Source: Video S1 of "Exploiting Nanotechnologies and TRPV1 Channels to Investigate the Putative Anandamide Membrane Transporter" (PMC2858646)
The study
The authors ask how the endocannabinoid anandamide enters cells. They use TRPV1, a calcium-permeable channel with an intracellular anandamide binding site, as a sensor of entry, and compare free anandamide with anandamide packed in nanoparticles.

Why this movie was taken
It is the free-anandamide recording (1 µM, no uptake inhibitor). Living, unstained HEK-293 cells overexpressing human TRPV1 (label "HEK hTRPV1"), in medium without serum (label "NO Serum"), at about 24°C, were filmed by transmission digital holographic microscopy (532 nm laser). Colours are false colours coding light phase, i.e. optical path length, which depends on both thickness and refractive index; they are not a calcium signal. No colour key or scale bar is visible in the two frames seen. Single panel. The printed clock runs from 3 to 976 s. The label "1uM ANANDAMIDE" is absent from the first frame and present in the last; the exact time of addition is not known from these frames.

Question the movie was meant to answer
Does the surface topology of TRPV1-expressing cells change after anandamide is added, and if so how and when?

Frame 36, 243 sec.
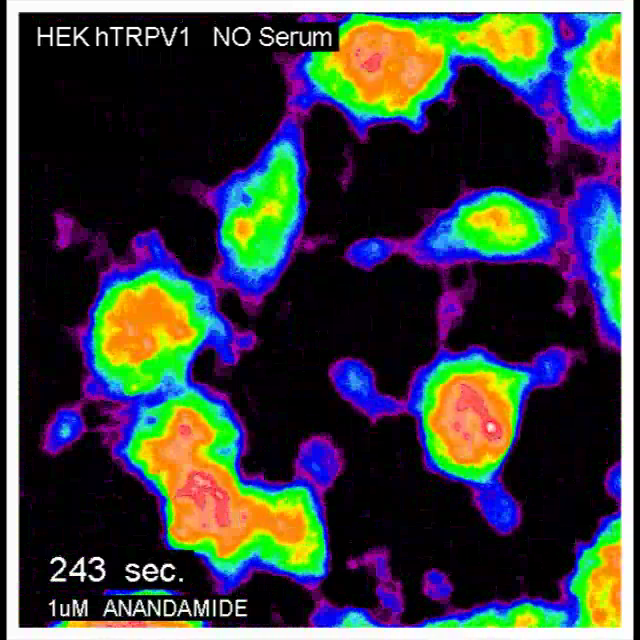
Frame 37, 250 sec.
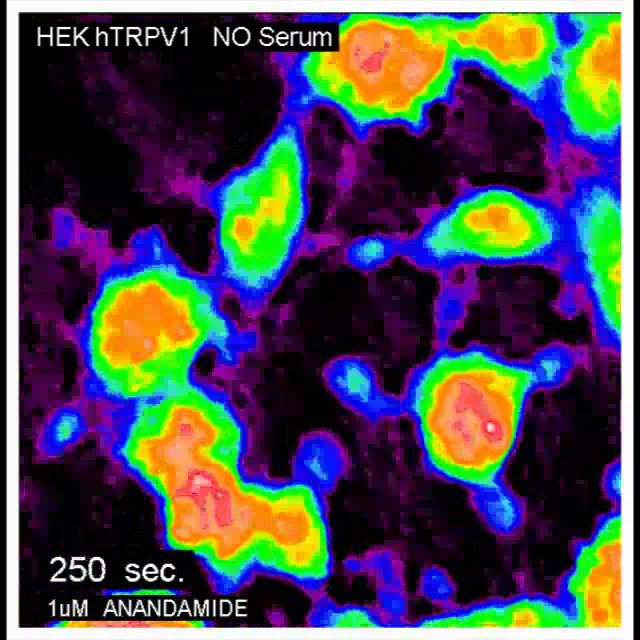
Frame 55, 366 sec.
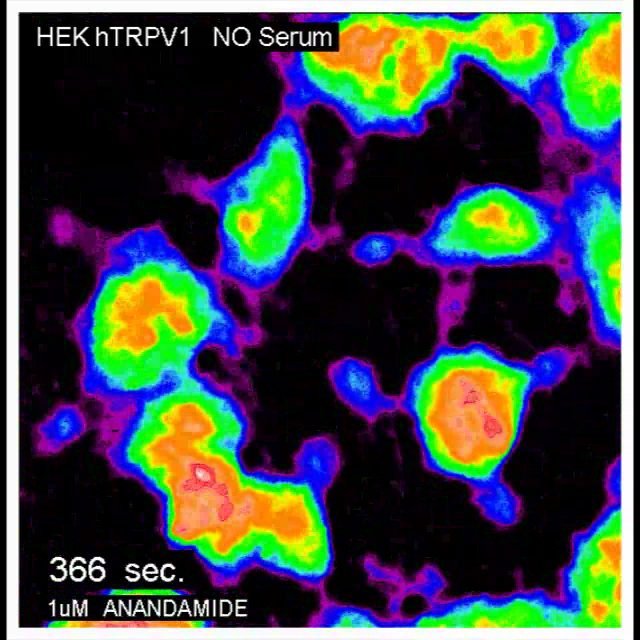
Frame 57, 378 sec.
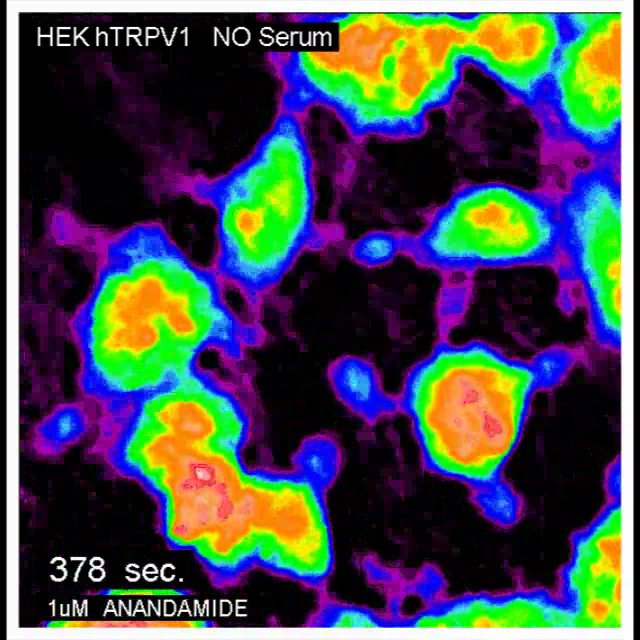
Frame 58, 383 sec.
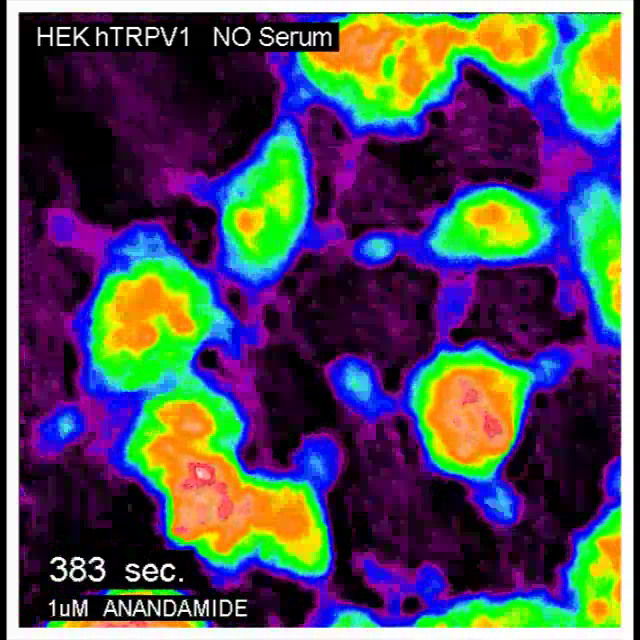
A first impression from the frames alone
Several swellings creep back toward their own cell body for more than ten minutes, while one held between two cells stays put. Seen: the notes call the swellings fixed, but against the same close-up box the isolated cell's chain-facing swelling shifts toward the body between about 243 and 976 s, and its gap to the cell margin narrows by roughly a third. The lower-corner swelling also moves toward the body and its neck shortens. The oval cell's swelling drifts toward that cell. The isolated cell's remaining corner swelling, whose strand continues to the neighbour beyond it, barely moves. The directions differ, so one stage drift does not explain them all. Inference: a swelling that has lost its outward anchor may be reeled in by residual tension or membrane resorption, and one still anchored at both ends is held. Slow retrieval would mean the processes are recovering, only far more slowly than the bodies. All positions are by-eye estimates.

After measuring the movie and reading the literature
Three of seven swellings creep toward their cells
In one field of anandamide-treated cells, three of seven tracked swellings (one of them present before the drug) drift 7–13 pixels toward their own cell over several minutes and slow down, two barely move and two move slightly away, and whether an outer strand can be seen does not reliably predict which.

The rule that loss of an outer anchor decides which swellings return did not pass the one test this movie allows. Outer-strand brightness is equally near the display floor for the isolated cell's right-corner swelling, which stays, and for the oval cell's swelling, which moves fastest at that time. Four of seven swellings fit the rule. Cutting strands or blocking myosin cannot be done here.

The motion itself is real but limited. Three of seven tracked swellings approach their own body between about 260 and 976 s: the isolated cell's chain-facing swelling by 12 px, its lower-corner swelling by 7 px, and the oval's by 13 px. The right corner and the bead between the two cells change by 1–3 px. The chain-tip swelling recedes by 5 px, and the left-hand swelling recedes by 15 px from the round cell, though its owner is uncertain. Tracking error is below 0.5 px, and the isolated and oval bodies keep their separation to 0.3 px, so drift is not the cause. Brightness jumps do not carry the motion. Outer edges move inward too.

The chain-facing gap halves; a part of that is the body contour advancing, an amount that depends on display level and is smaller by gradient. Two swellings are almost still after 600–700 s. Only the chain-facing one keeps creeping, and it first moved outward until about 260 s. The oval's swelling already existed at frame 3, so the drug did not make it.

The likeliest account is uneven, partial relaxation after a contraction, with necks shortening while the isolated body spreads. Seen are positions, slowing and contours; cause, force and dependence on the drug are untested, since only some 16 s precede the drug label. Sliding along a membrane strand remains possible for the oval's swelling, and so does ordinary movement of processes and neighbours.

No other movie repeats it. Each shows a single rounded cell: S3's bud keeps its reach, S2's swelling mostly extends, S4 ends too soon.

The paper shows the isolated cell's swellings at about 200 s in Figure 2 and times first extrusions in Figure 3; Figure 8 gives renderings. I found no passage on retrieval. Retraction bulbs shaped by attachment, cannabinoid-driven retraction over 10–20 min and bleb retraction are known. What remains is a small unreported example in one field.

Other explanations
1. Anchor loss and reeling (about 15%). For: isolated cell's corners and the bead. Against: oval's, chain-tip and left-hand swellings; equal outer-strand levels for one still and one moving swelling. Saved only if strands below the display floor, slack, or severed necks are assumed. One point in its favour: the oval's outer strand was faint while it moved and clearer when it stopped; but the right corner's strand brightened in the same way without any motion.

2. Sliding along a continuous membrane strand (about 15%), for the oval's swelling: strands lie on both sides, and swellings move along tubes pulled from cell-derived vesicles (PMC9950420). Against: for the other two, bulb-like ends with shortening necks.

3. Ordinary process and neighbour movement unrelated to recovery (about 15%). The spindle cell shifts about 15 px in the direction of the oval's swelling; there is no drug-free baseline long enough to exclude it. Against: spindle-to-swelling distance grows by 8 px, so it is not simply carried.

4. Artefact (about 5%). Against: constant isolated-to-oval distance, sub-pixel tracking, jumps not carrying the motion.

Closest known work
Nearest: PMC3705140 (opened), NG108-15 neurite collapse: detached tips are pulled in as retraction bulbs, while substrate-bound filopodia stay as fibres. Same: bulb retreat, role of attachment. Different: growth cones, visible cytoskeleton, no TRPV1.

PMC4179426 (opened): cannabinoid agonists retract growth cones via CB1, Rho/ROCK and myosin II, plateau at 10–20 min, retraction bulb and trailing remnant. Same: time scale and shape. Different: neurons, CB1, much larger movement.

PMC4632591 (opened): blebs retract over 1–2 min, the body expanding in the model. Different: faster, no process.

PMC9950420 (opened): swellings on tubes from HEK293T and NRK vesicles can move along the tube.

What is left as new: only that a few swellings on TRPV1-HEK processes drift inward by pixels after anandamide, in one field.

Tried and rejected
Threshold body areas as main evidence: rejected, brightness offset jumps and my first isolated-cell box was clipped. Registration on fixed debris: none clear of the display floor, so relative distances were used. Level-based peak offsets for the oval's swelling jump between spots. Strand test for the lower corner is invalid at frames 121–141 (values above 7, because the tracked point left the box) and was discarded there; its earlier values are at background. Left-hand swelling tracking is weak late, as it fades. The reader's anchor rule was tested and not supported. Ten literature searches found no report of TRPV1 process swelling followed by retrieval; a search limited to titles and abstracts does not prove absence.

